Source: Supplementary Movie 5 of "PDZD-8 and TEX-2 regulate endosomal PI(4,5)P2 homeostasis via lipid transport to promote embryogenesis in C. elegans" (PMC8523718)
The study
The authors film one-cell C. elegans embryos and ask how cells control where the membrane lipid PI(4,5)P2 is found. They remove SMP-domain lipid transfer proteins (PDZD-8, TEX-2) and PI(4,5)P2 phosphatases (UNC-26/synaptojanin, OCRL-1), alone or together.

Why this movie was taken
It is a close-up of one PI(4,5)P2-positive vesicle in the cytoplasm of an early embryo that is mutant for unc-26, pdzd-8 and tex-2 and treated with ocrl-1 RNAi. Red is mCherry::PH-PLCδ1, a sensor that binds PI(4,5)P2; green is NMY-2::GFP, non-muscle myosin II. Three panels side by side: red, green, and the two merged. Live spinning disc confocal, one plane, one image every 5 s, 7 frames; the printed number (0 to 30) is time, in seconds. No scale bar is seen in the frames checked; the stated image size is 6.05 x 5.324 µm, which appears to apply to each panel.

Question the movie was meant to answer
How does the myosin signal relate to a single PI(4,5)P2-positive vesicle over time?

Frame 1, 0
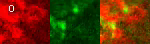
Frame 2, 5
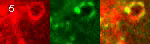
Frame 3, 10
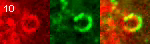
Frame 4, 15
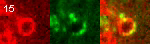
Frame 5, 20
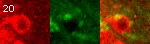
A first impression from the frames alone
The myosin coat lies on the trailing side of the moving vesicle, and coat and heading turn together. Seen: at 5, 10 and 15 s the middle of the NMY-2 arc lies roughly opposite the vesicle's next displacement. By eye these steps are about 1.7, 0.6 and 0.6 µm. As the arc shifts round the rim toward the lower free flank, the heading turns the same way: first mostly along the crowd's edge, then more toward the crowd, then toward it and slightly back. At 20-25 s, with almost no coat, the vesicle nearly stops. Established: branched actin nucleated on PI(4,5)P2-rich vesicles can propel them as comets in other cells. Inference: the coat could mark a rear actin shell that pushes or squeezes the vesicle forward. Cytoplasmic flow could instead both drag the vesicle and sweep the coat to its rear, or myosin could be excluded from the crowd-facing side by chance. With only three steps, and a 25-30 s step of about 1 µm with no visible coat, a coat is not required for motion. The notes treat transport as passive and do not compare arc and heading.

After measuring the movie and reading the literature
Vesicle's heading follows its cluster, not its coat
In a worm embryo, one vesicle with a one-sided myosin coat moves away from its coat for three frames, but it turns and stalls with the whole vesicle cluster around it, so the coat need not steer it; only its first fast step is larger than the cluster's drift, and the cause of that excess is untested.

What counts against my reading comes first. In the first coated step (5-10 s) the vesicle goes 1.74 µm and the cluster only about 0.6 µm; the excess of 1.25 µm points away from the myosin arc, and at 5 s the coat's gap lies along the heading rather than toward the crowd. Tests of cause, an actin marker or an actomyosin perturbation, cannot be run on this movie.

The reader's geometry is partly confirmed for one vesicle. In 3 of 3 coated steps the arc lies within about 52 degrees of the rear, but it is broad and patchy (resultant 0.12-0.37). The co-turning is fragile: from 10 to 15 s the heading swings 60-80 degrees while the bare gap stays near 182-192 degrees, close to the measured crowd direction. The gap faces the crowd in 2 of 3 coated frames.

The close-up is a crop of Movie 4, frames 97-103, so its surroundings can be tracked with the vesicle masked. Over eight steps, coated and bare, the vesicle's direction agrees with that of its cluster in 8 of 8 (cosines 0.71-1.00; mismatch 3.2 px against 6.0 when steps are shuffled, exact p = 0.00005, ignoring serial dependence). The turn toward the crowd at 15-20 s, the stall at 20-25 s and the move at 25-30 s are all shared. In 2 of 3 coated steps the vesicle's own motion is only 0.18-0.23 µm, near fitting error. Three free neighbours with little myosin also go down and left at 5-10 s, by about 0.95-1.2 µm, which leaves some 0.6-0.9 µm unexplained. Shear at the cluster edge, rolling or movement in z could supply it, as could a brief push: untested. The bare vesicle has a 0.48 µm excess of its own at 25-30 s, so excess motion does not need a coat.

Other candidates in Movie 4 show no relation (mean cosine 0.01 +/- 0.07, n = 110), but detection was impure and this null is weak; a stricter set leaned toward the claim with too few events. No other opened movie could test it.

The paper prints the frames (Fig. 4e), reports a transient coat of about 10 s, and shows C-shaped coats in Fig. 2a; Supplementary Fig. 4 shows only whole embryos. I found no analysis of coat side against heading. The nearest opened outside work shows actin comets in OCRL-null cells.

Verdict: for this one vesicle, heading follows the cluster; coat steering is not supported (cluster drift with a crowd-facing gap about 70%, push about 7-8%).

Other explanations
1. Rear actomyosin pushes the vesicle (about 8%). For: 3/3 raw headings lie away from the arc; at 5 s the gap points exactly along the heading; the 5-10 s excess is away from the arc; lifeACT is on NMY-2 vesicles in QKO (Fig. 2e); OCRL-null cells make vesicle comets. Against: 2/3 coated steps have almost no own motion; after subtraction the 15-20 s residual is not opposite the arc; bare motion at 25-30 s has its own 0.48 µm excess, so a coat is not needed for excess.
2. Relative flow sweeps the coat rearward (about 7%). For: 5-10 s motion relative to the crowd. Against: relative motion is near zero at 10-20 s while the coat stays one-sided.
3. Coincidence with patchy coat loss (about 15%). For: one vesicle, three serially linked steps, selected after viewing; C-shaped or patchy coats also appear on small QKO vesicles (Fig. 2a, e). Independent-angle chance of 3/3 within 52 degrees is about 0.02 (my arithmetic), which overstates the evidence.
4. Channel lag: one sCMOS camera listed, exposures around 500 ms, order not given. A 0.5-1 s lag would shift green by about 1.5-3 px in the fast step; not resolved, cannot make a gap.

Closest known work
Nearest opened: PMC8523718 (source), same vesicle, transient NMY-2 coat; heading not analysed. PMC4358339 (opened, keyword passages): OCRL-null human fibroblasts, N-WASP/Arp2/3 actin comets on endocytic vesicles. Same: PI(4,5)P2 on vesicles after OCRL loss, polar cytoskeleton. Differs: actin comets, no myosin coat, human cells. Abstract only, not opened: PMC4359923 (actomyosin coats compress fused secretory granules, not transport); PMC7349012 (symmetry breaking of minimal actomyosin cortices in droplets).
Left as new: only that this vesicle's heading follows its cluster and a first-step excess of unknown cause; neither establishes a new biological effect.

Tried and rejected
A check fit at 5 s was wrong; redone. Registration inside the small crop was ambiguous or edge-of-range in several steps; redone in Movie 4. In a check one small window gave (9,7) for 15-20 s (r 0.53, runner-up (-5,-1) r 0.49), against the other windows; all six windows in a check gave about (-5,-1). Strict detector: 8 events including 3 from this vesicle, mean cos -0.30 raw (n=7, p 0.16), -0.61 flow-subtracted (n=4, p 0.08), i.e. leaning towards the reader's claim but too few and not independent. Loose detector: other vesicles 0.01 raw (n=110), 0.09 subtracted (n=63); main vesicle -0.81 raw (n=3), -0.68 subtracted (n=1); thumbnails show many non-rings. Viewing clusters by eye did not give a clean set of tracked arcs; one ring away from the crowd looks fully coated at frame 94, by eye only.

